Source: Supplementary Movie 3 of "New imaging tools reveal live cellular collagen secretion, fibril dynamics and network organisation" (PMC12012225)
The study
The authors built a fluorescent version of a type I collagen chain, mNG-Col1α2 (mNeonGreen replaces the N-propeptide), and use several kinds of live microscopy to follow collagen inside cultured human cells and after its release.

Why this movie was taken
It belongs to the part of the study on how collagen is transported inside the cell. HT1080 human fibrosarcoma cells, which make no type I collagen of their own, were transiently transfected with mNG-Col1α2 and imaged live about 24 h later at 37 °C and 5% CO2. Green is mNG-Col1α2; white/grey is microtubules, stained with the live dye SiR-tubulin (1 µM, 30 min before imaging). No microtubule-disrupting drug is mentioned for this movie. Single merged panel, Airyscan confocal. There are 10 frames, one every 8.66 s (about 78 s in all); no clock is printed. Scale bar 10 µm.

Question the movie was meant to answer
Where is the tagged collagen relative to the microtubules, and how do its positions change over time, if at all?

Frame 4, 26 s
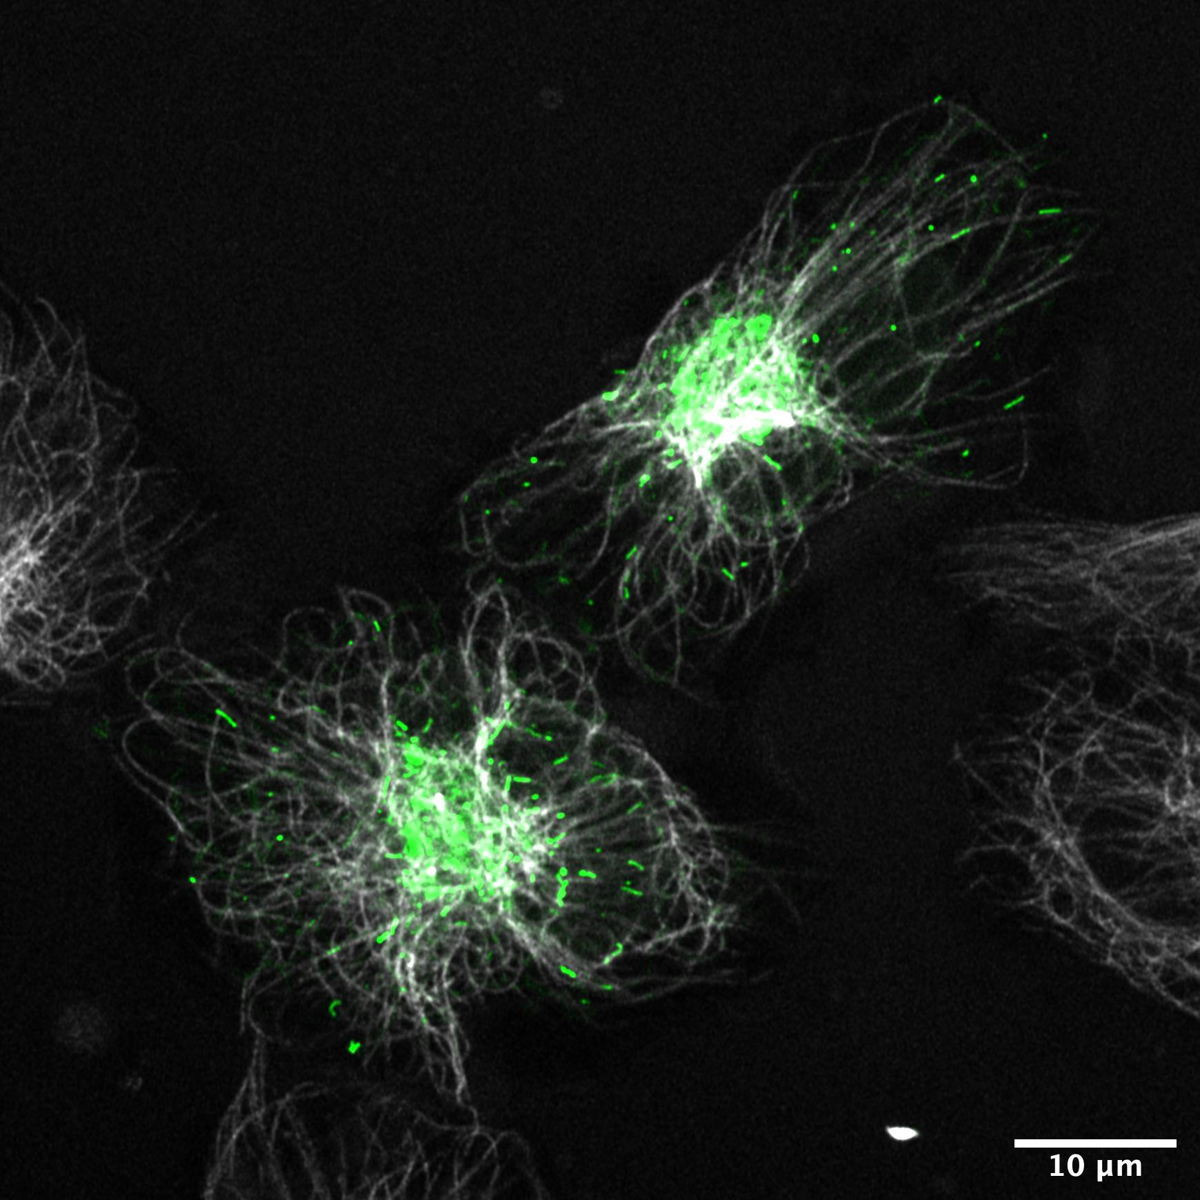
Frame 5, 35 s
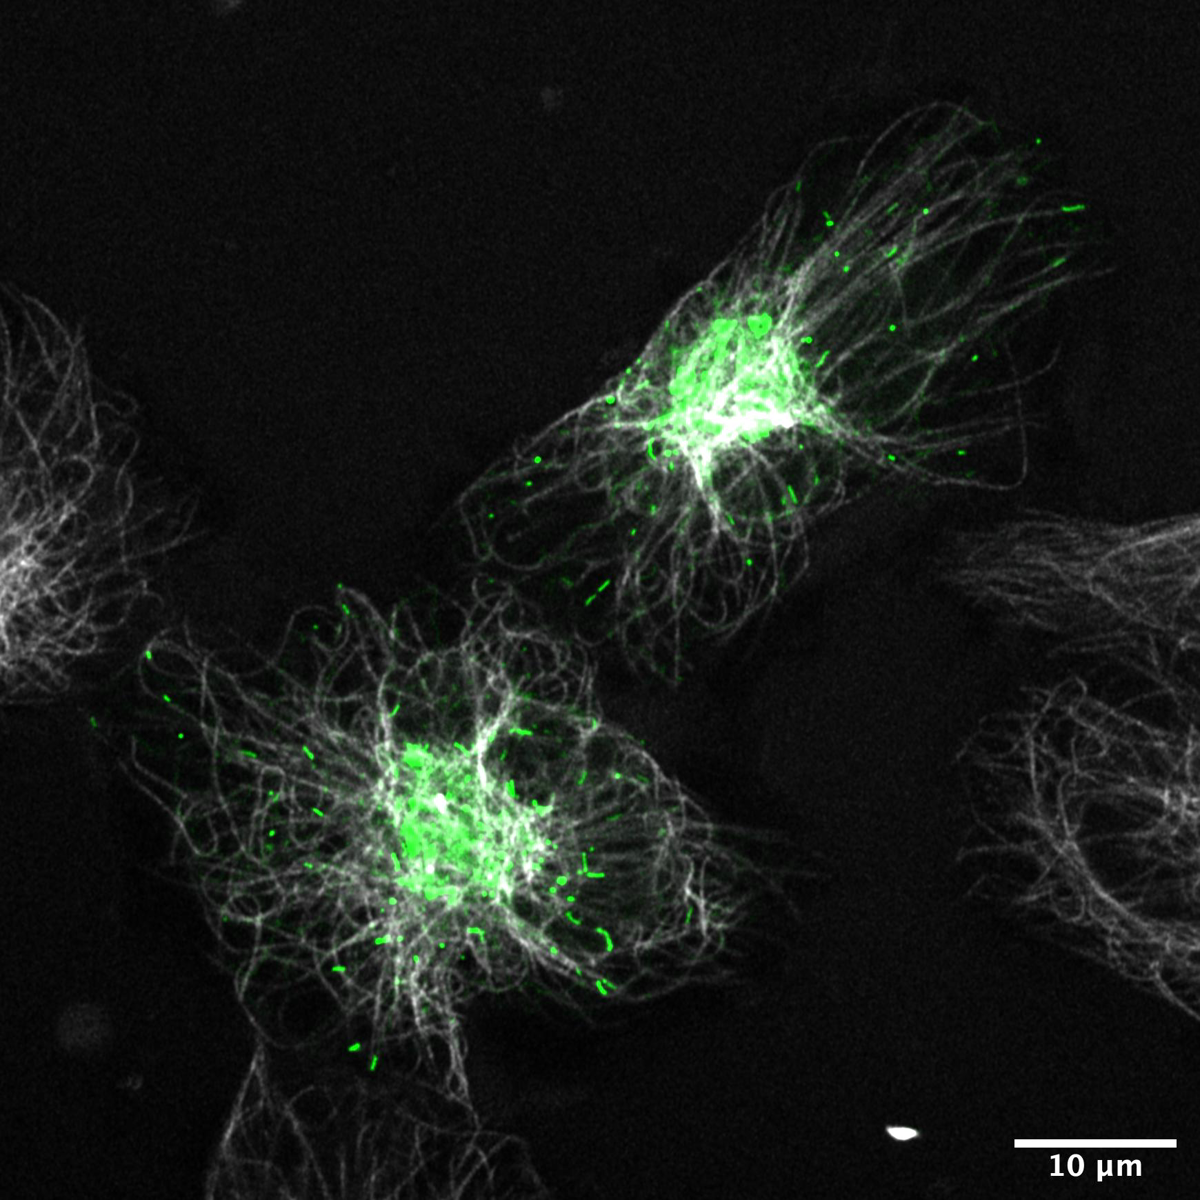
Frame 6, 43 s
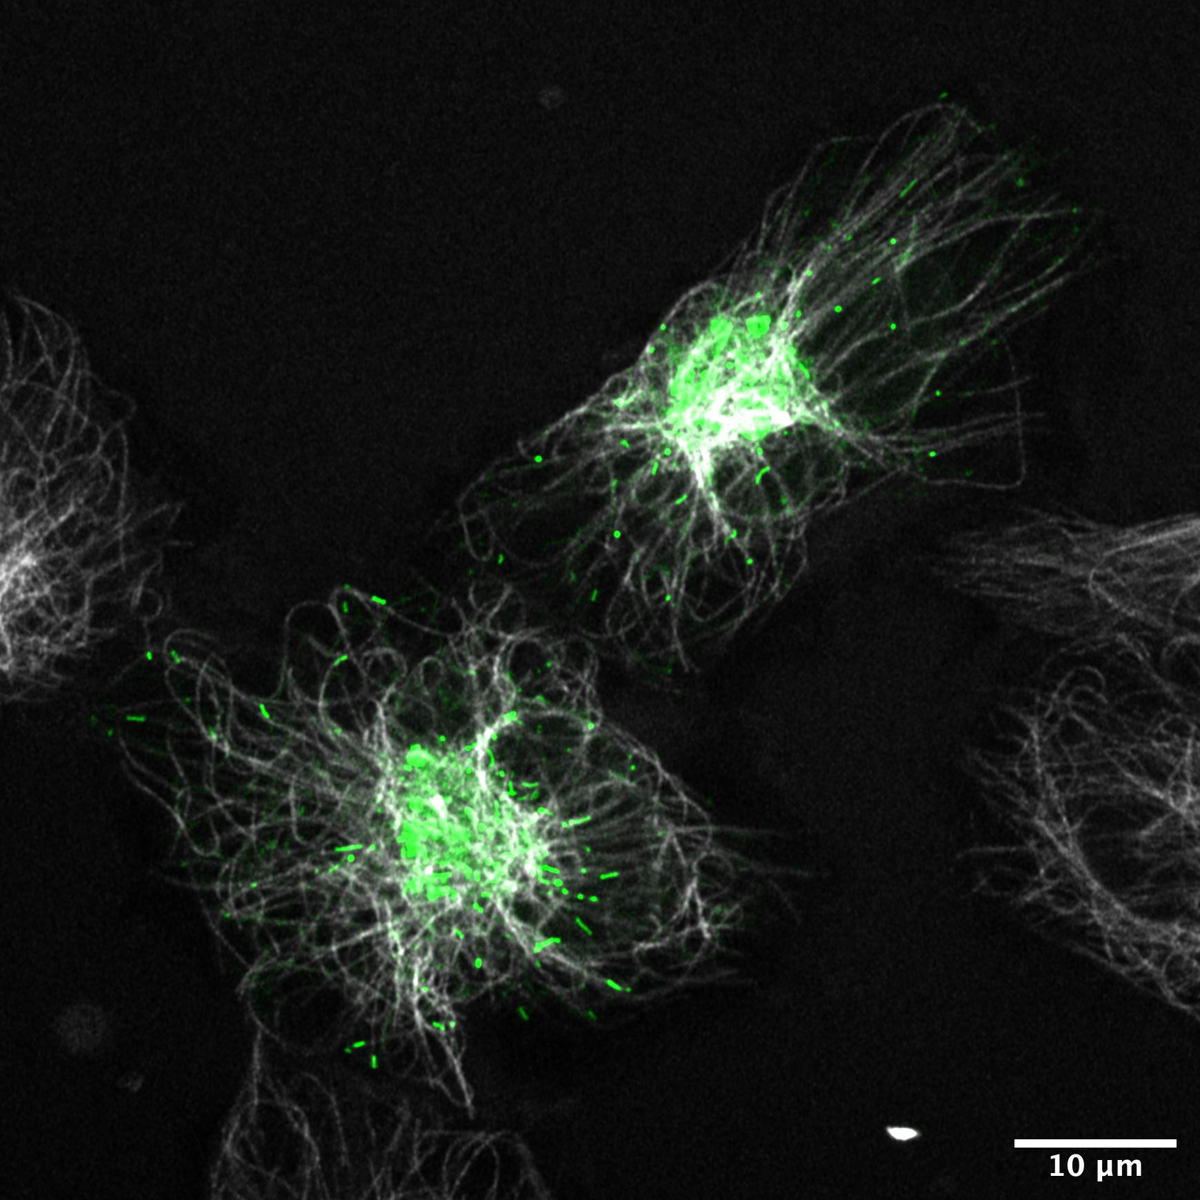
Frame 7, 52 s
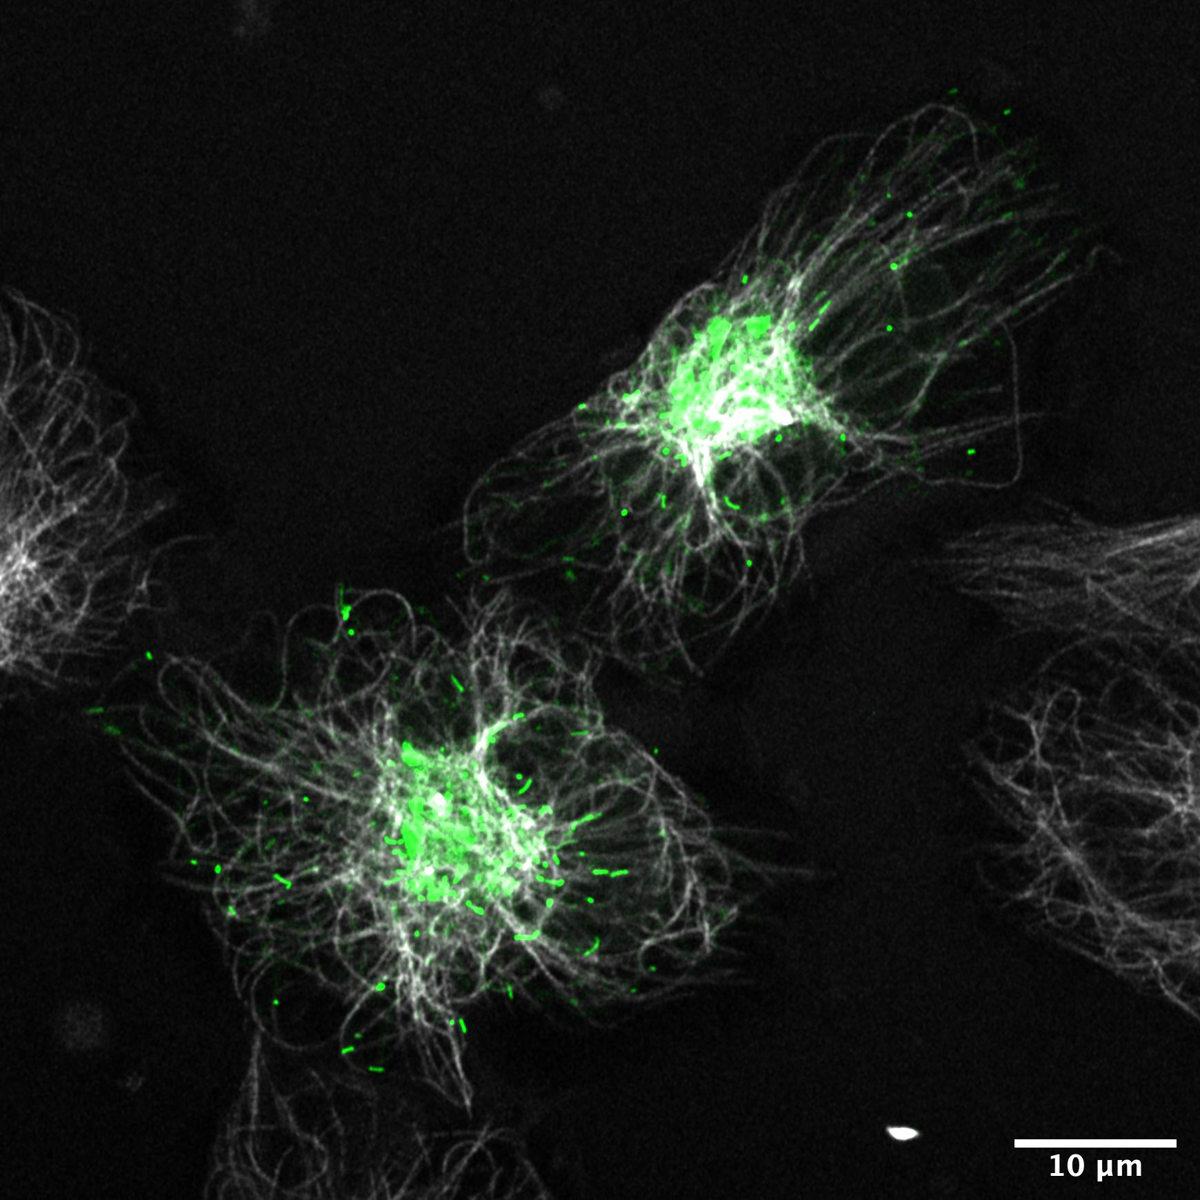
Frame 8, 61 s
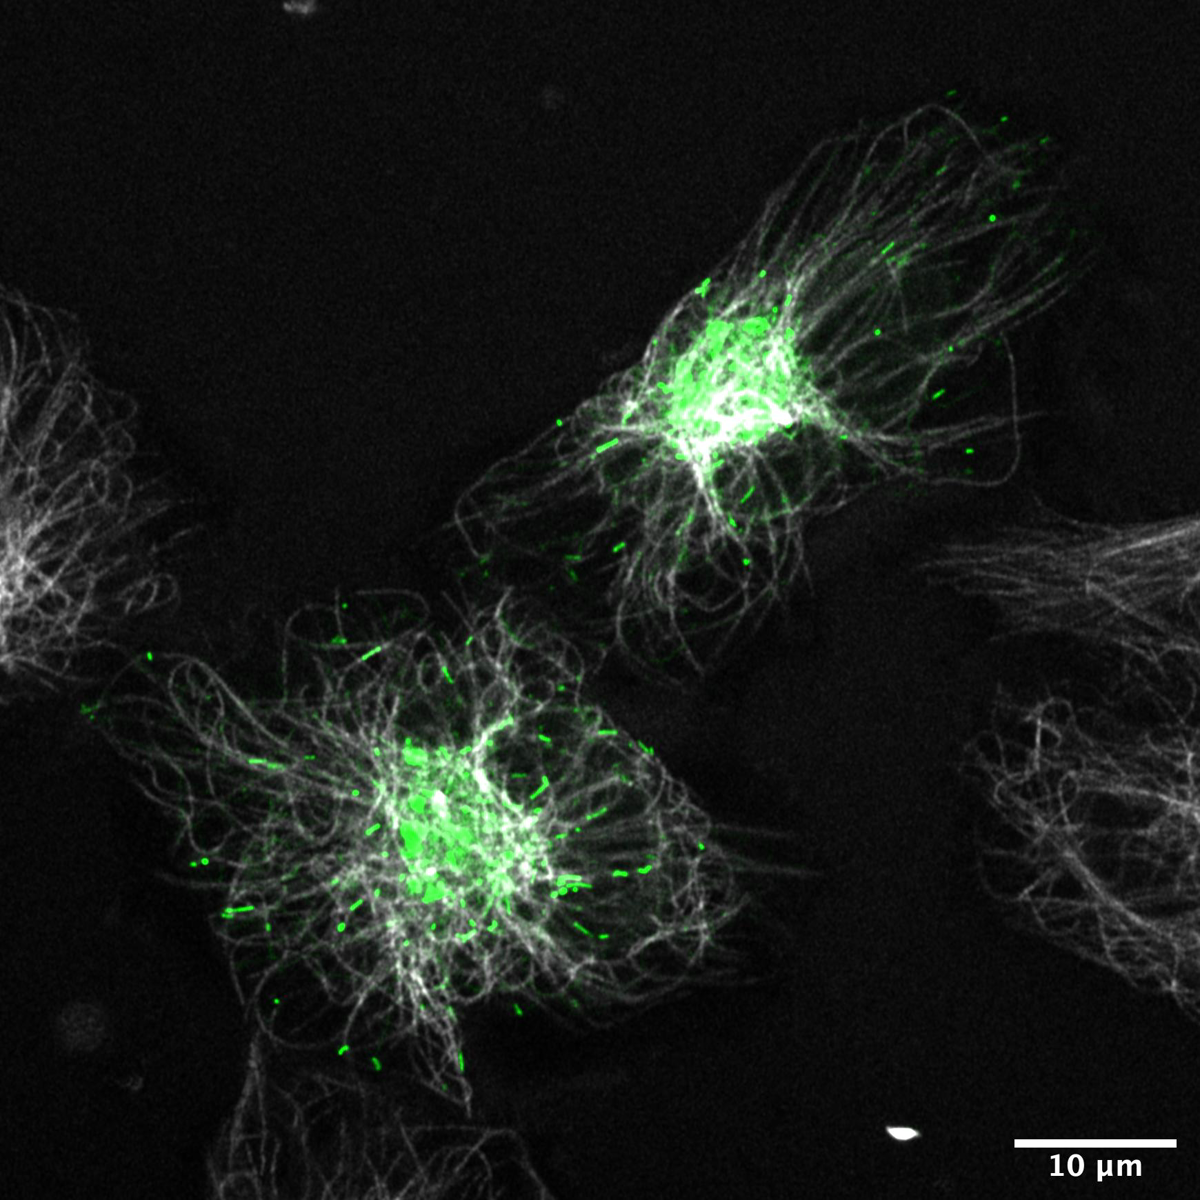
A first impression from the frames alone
Collagen accumulates at one cell tip within about 50 s. Frames: collagen is faint at this tip at 26-43 s, brighter at 52 s, within about 0.5 µm of the same place at 61 s, and a clump about 1 µm across at 78 s (about sixfold after 43 s, from the earlier measurement). Other peripheral signal turns over in one frame, so one place that keeps and gains collagen is exceptional. Established: plus-end transport can deliver carriers faster than they fuse, and secretion in other cells can be concentrated near focal adhesions. Inference: this may be a docking or waiting site, a local secretion hotspot, or collagen retained just outside the membrane. It is a single site, and refocusing could add to the rise.

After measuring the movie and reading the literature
Collagen carriers gather at a cell tip
Over about 50 seconds collagen-carrying spots build up at one tip of one cell, a strong example of the gathering at the cell edge that the paper already describes; whether they were docking for release could not be tested.

Collagen carriers leave the Golgi, travel along microtubules and stop somewhere before release. The reader saw one tip, of one cell, where green signal stays and grows.

What cannot be tested comes first. No marker, z-stack or fast recording exists here, so docking, fusion and a local lift of the tip into focus remain open.

The build-up is real. In a 2.8 µm box green rises from 615 to 18894 units with one flat step; outside the cell it is zero, and drift is at most 0.2 px. The spots at 52 and 61 s are 0.56 µm apart, and the final clump is about 1.1 µm across.

It is also among the strongest: second of 134 margin sites, 11 of which rose clearly, and the steadiest of the large rises. The reader is mostly right that carriers elsewhere turn over, since 516 of 625 tracks last one frame. But 23 last four or more, and pairs that stay put number 212 against 31 to 48 by chance. Six margin sites fell, two by more than the tip rose.

The sixfold figure is fragile. From 43 to 78 s the gain is 2.9-fold in the small box, 1.25-fold in a wider one, and nil in a 6.2 µm box, perhaps because a carrier lay 2.6 µm away at 43 s. The number of spots does not climb steadily (1,1,2,2,1,2,1 from 26 s). The clump is worth one to a few carriers.

In the one other movie that could be measured, 9 of 40 margin sites rose and 4 fell, with a lasting clump at one. The colchicine movie was viewed, not measured.

I judge ordinary carriers arriving and lingering most likely, about 70%. Microtubules rearranged there from a loop to a fan, so a change of tip shape or focus is a serious rival, about 20%. A special hotspot or external retention is possible but unsupported.

The paper already says that vesicles accumulate at the periphery, 'often within cellular projections' (Fig. 1C), and pause about 33 s before bursting near the edge. It does not plot this tip; its microtubule figures and supplementary figures show no such trace. Hotspots beside focal adhesions are known for collagen X, and kinesins that set where vesicles are secreted are known too. What is left is one time course of a reported behaviour.

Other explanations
1. Local focus or tip shape change (about 20% as main cause; raised). For: microtubules at this margin change from a loop to a fan and the tip was nearly empty of both signals at f1-f3; outermost green moves from x=115 (f1) to 77 (f10), although this includes the clump. Against: grey sharpness around the tip stays at 0.068-0.077 and in five other regions is also flat, but this tests global and wide-area focus, not a small lift of the tip.
2. Specialised adhesion-linked hotspot (about 6%). For: second strongest rise of 134 margin sites; RAB6 carriers fuse near focal adhesions in HeLa. Against: no adhesion marker and no fusion here; 11 of 134 sites rise and 6 fall.
3. Collagen retained outside (about 4%). For: persistence. Against: positions and shapes shift each frame; in the source TIRF burst the released signal fades within about 1.5 s. Not tested by surface staining.
4. Noise, stage drift or bleaching: not supported by checks.

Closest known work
Nearest: PMC12012225 (source, opened): same construct and cell line, reports accumulation in projections and the pause before release. Left as new: only a time course at one tip with microtubules in view.
PMC6605799 (opened, passages): collagen X and other cargos go along microtubules to hotspots near focal adhesions; ELKS loss makes vesicles accumulate at the periphery. Differs: HeLa, type X, adhesion marker and exocytosis measured.
PMC7710357 (opened, passages): KIF5B and KIF13B carry Rab6 vesicles to the periphery and set where they are secreted. Differs: other cargo, HeLa, no such tip build-up examined in the passages read.
PMC8860094: search listing only, not opened; fluorescent procollagen Iα1.

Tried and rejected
Stage drift, global focus loss and bleaching. My own first claim that fast turnover elsewhere was 'refuted': withdrawn, since 516 of 625 tracks last one frame. My first uniqueness scan mixed interior and margin sites, so it was repeated on margin sites and put the tip second of 134. First Movie 1 edge mask included interior points; redrawn and falls added. A steady growth in number of spots: not found. The margin mask just excludes the clump centre, though the window at (100,710) covers it.

